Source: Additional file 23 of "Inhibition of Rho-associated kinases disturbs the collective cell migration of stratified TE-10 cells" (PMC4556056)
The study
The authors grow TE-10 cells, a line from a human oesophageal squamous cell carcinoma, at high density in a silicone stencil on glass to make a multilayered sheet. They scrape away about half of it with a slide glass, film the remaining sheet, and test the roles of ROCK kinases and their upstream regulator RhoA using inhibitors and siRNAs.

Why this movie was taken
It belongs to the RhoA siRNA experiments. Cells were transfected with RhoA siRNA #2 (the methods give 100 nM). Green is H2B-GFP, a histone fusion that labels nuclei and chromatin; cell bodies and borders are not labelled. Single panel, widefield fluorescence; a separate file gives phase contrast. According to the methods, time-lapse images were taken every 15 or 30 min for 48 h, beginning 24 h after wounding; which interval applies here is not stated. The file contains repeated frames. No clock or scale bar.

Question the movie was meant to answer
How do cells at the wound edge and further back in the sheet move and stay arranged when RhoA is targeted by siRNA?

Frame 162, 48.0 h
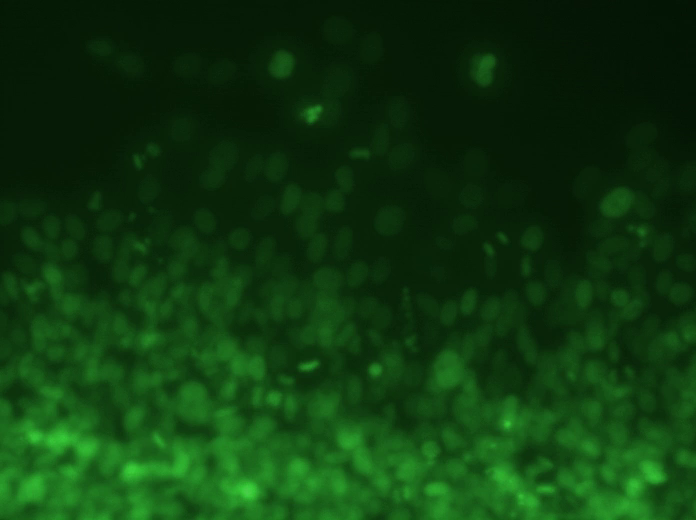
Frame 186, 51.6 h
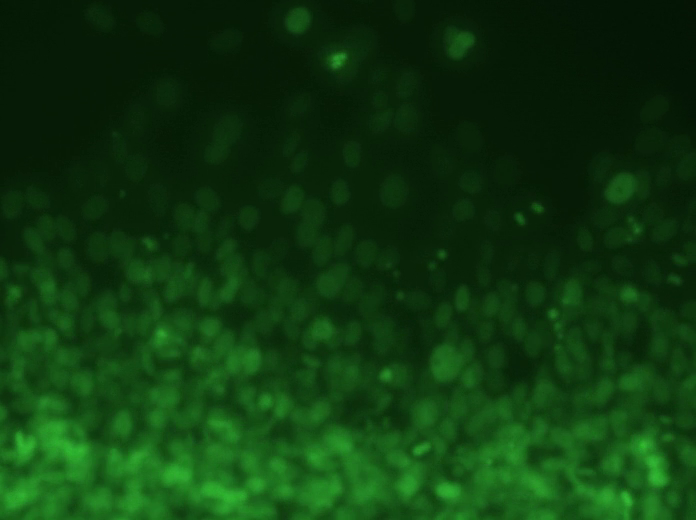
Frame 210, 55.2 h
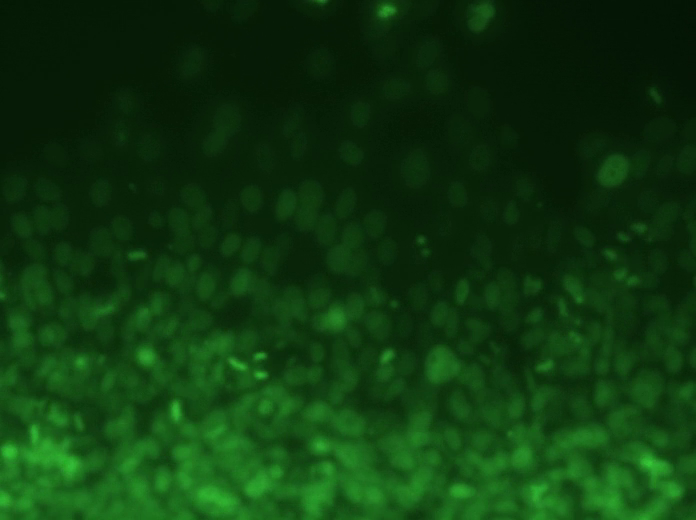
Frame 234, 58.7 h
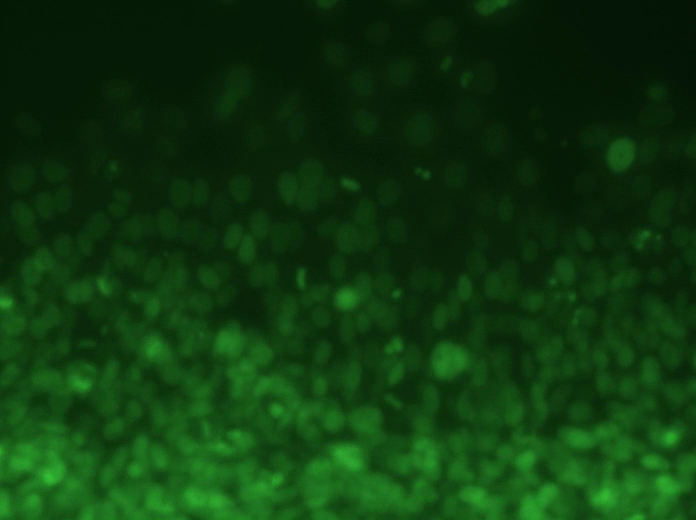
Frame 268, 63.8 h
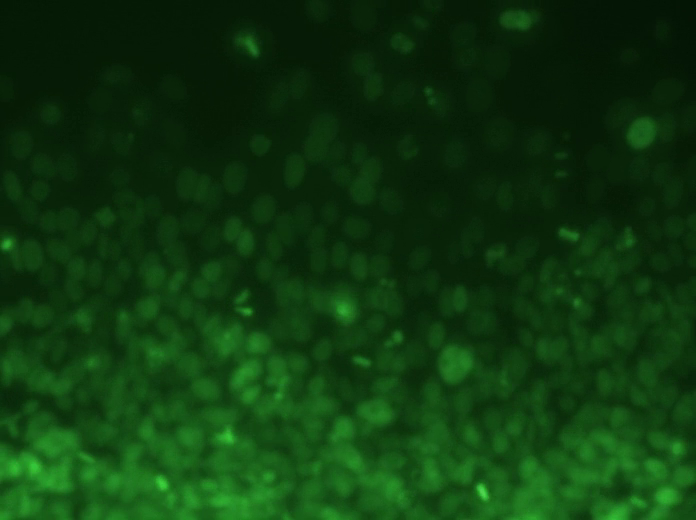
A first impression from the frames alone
Three-armed chromatin figures recur in every zone, including V- and Y-shaped figures in the multilayer that the notes do not report. Seen: besides the figures in the notes (45.9-47.3 h, 63.8 h, 70.1-72.0 h), the close-ups show a Y in the rear left of the field at about 63.8 and 65.1 h, with smaller separated pieces there by 66.5 h. A bright V-shaped mass also sits in the multilayer from about 49.9 to 51.6 h and is clumped by 52.8 h. Known: three-armed metaphases usually mean three spindle poles, and extra poles often follow failed cytokinesis. RhoA is needed for cytokinesis, but this carcinoma line also shows a three-way division in its negative-control film. Inference: the multipolar rate may be substantial, and the outcomes differ (two masses, several pieces, death, or long holding). That mix could show how tetraploid cells are resolved in a migrating sheet. A V could also be a bent or tilted plate, or two overlapping plates.

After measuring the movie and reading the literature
Three-way cell divisions occur with or without RhoA
Across five films, seven oesophageal cancer cells arranged their chromosomes in a three- or four-armed star, two of them after clearly carrying two nuclei, and three of the seven were in control films, so this film does not show that targeting RhoA causes such divisions.

First, what could not be tested: there is one RhoA film, no marker for spindle poles, and no failed cytokinesis was caught for any parent. Cause and mechanism are therefore open.

TE-10 cells occasionally arrange condensed chromatin as a three-armed star instead of a straight plate. Of five figures examined in this film (96 distinct images, about 30 min apart), two are true stars. One, in the middle rows, holds its Y for about 2-2.5 h, opens into a three-way star at f161, and is replaced by beads and bright fragments, with small refractile bodies in phase contrast. Death after a tripolar anaphase is inferred. The other, near the front, appears when two large touching nuclei vanish together; one cell rounds up there in phase contrast, so the parent very probably had two nuclei. It is still a Y at the end, at least 2.5 h later.

Neither of the reader's multilayer additions stands as multipolar. The rear-left Y is a condensed body beside a neighbour that divides into two ordinary bars. The lateral V is a real shape, but lasts over five hours and never separates; stacking prevents a verdict. The bright front V is a bent or tilted plate giving two masses, also after two nuclei.

Controls matter most. The same search finds two Ys in the negative control, one from a two-nucleus parent, one in vehicle, and a Y and an X in ROCK siRNA; none was clear in Y27632. So 3 of 7 figures are in controls, and 2 of 7 parents are clearly binucleate. Per bright-plate track the RhoA film has 2 of 165 and the controls 3 of 91 (Fisher p=0.35). These tracks are mostly genuine mitoses but include double counts, and their totals disagree with the paper's equal division counts. A modest increase is not excluded, and knockdown was strong in the blots; but nothing points to an increase. The longer stars in the RhoA film rest on two cells.

This agrees with print. Binucleate human cells divide two or more ways, multipolar metaphase is prolonged, and RhoA or ROCK inhibition lowers multipolarity in p53-null tetraploid fibroblasts. The paper reports division totals, not multipolar figures. What remains new is only their occurrence in these sheets. A blind count from binucleate cells, in replicate films with a centrosome marker, would settle whether RhoA matters.

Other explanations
1. RhoA knockdown raises multipolar mitosis through failed cytokinesis (about 12%). For: RhoA is needed for cytokinesis (established); RhoA protein falls to roughly a tenth or less of control in the paper's blots, although mRNA stays near 40% for siRNA #2, so poor knockdown is not a good excuse; E is binucleate. Against: 2/165 vs 3/91 in controls, and a binucleate-parent Y in the negative control. The counts are too small to exclude a modest rise, and cells may have become binucleate before knockdown.
2. RhoA knockdown lowers the share or lengthens the armed stage (about 7%). For: 1.2 figures per 100 tracks against 5.0 in the negative control and 3.8 in ROCK siRNA; armed stage about 2-2.5 h in C and at least 2.5 h in E, against about 1-1.5 h in two negative-control figures and 2 h in two ROCK figures. Against: two cells, 30-min sampling, p=0.18-0.35, unequal detection between fields; long multipolar metaphase is known without any RhoA change.
3. Overlap or tilted plates: correct for the rear-left figure, likely for the front V and possible for the multilayer V; rejected for C (three-way star) and E (one rounded cell).
4. Repeated frames or compression: rejected, since C and E persist and change over 5-6 distinct images.

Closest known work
Nearest opened: PMC5355243 (passages). Live imaging plus FISH: binucleate human bronchial and mesothelial cells from failed cytokinesis divide bipolar or multipolar. Same: two nuclei, then a tripolar or bipolar mitosis. Differs: asbestos, non-carcinoma lines, origin of the two nuclei and chromosomes followed.
PMC3208627 (passages): in p53-null tetraploid fibroblasts, inhibiting RhoA or ROCK lowers multipolar mitosis from 38% to 20% or 16%. Same pathway, opposite direction to the reader's idea. Differs: inhibitors, induced binucleates.
PMC2289843 (passages): H2B-GFP tri- and tetrapolar divisions with prolonged metaphase. Same figures and hold; other lines, no RhoA.
Abstract openings only: PMC10185344 (ROCK inhibition, binucleation, multipolar spindles in BRCA2-deficient cells); PMC6721694 (polyploid cells after heat); PMC5748979 (E-cadherin and multipolar division).
Left as new: only the occurrence in this TE-10 sheet, in control and RhoA/ROCK siRNA films. No hit described it (titles and abstracts only).

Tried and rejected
Rear-left Y as one cell (two objects). Multilayer V as a metaphase (over 5 h, no anaphase; not decidable). Front V as tripolar (two masses). Candidate (474,227), f137: normal prometaphase that divides in two. Y27632 f247: irregular bright cluster. RhoA enrichment: not found. Backtracking E to a failed division: origin lost. The shape detector recovered C, E, the control-film three-way division and further control cases, but is weak in the multilayer and on tilted plates; counts are lower bounds. Denominator check: mostly real mitoses, with some double counting.

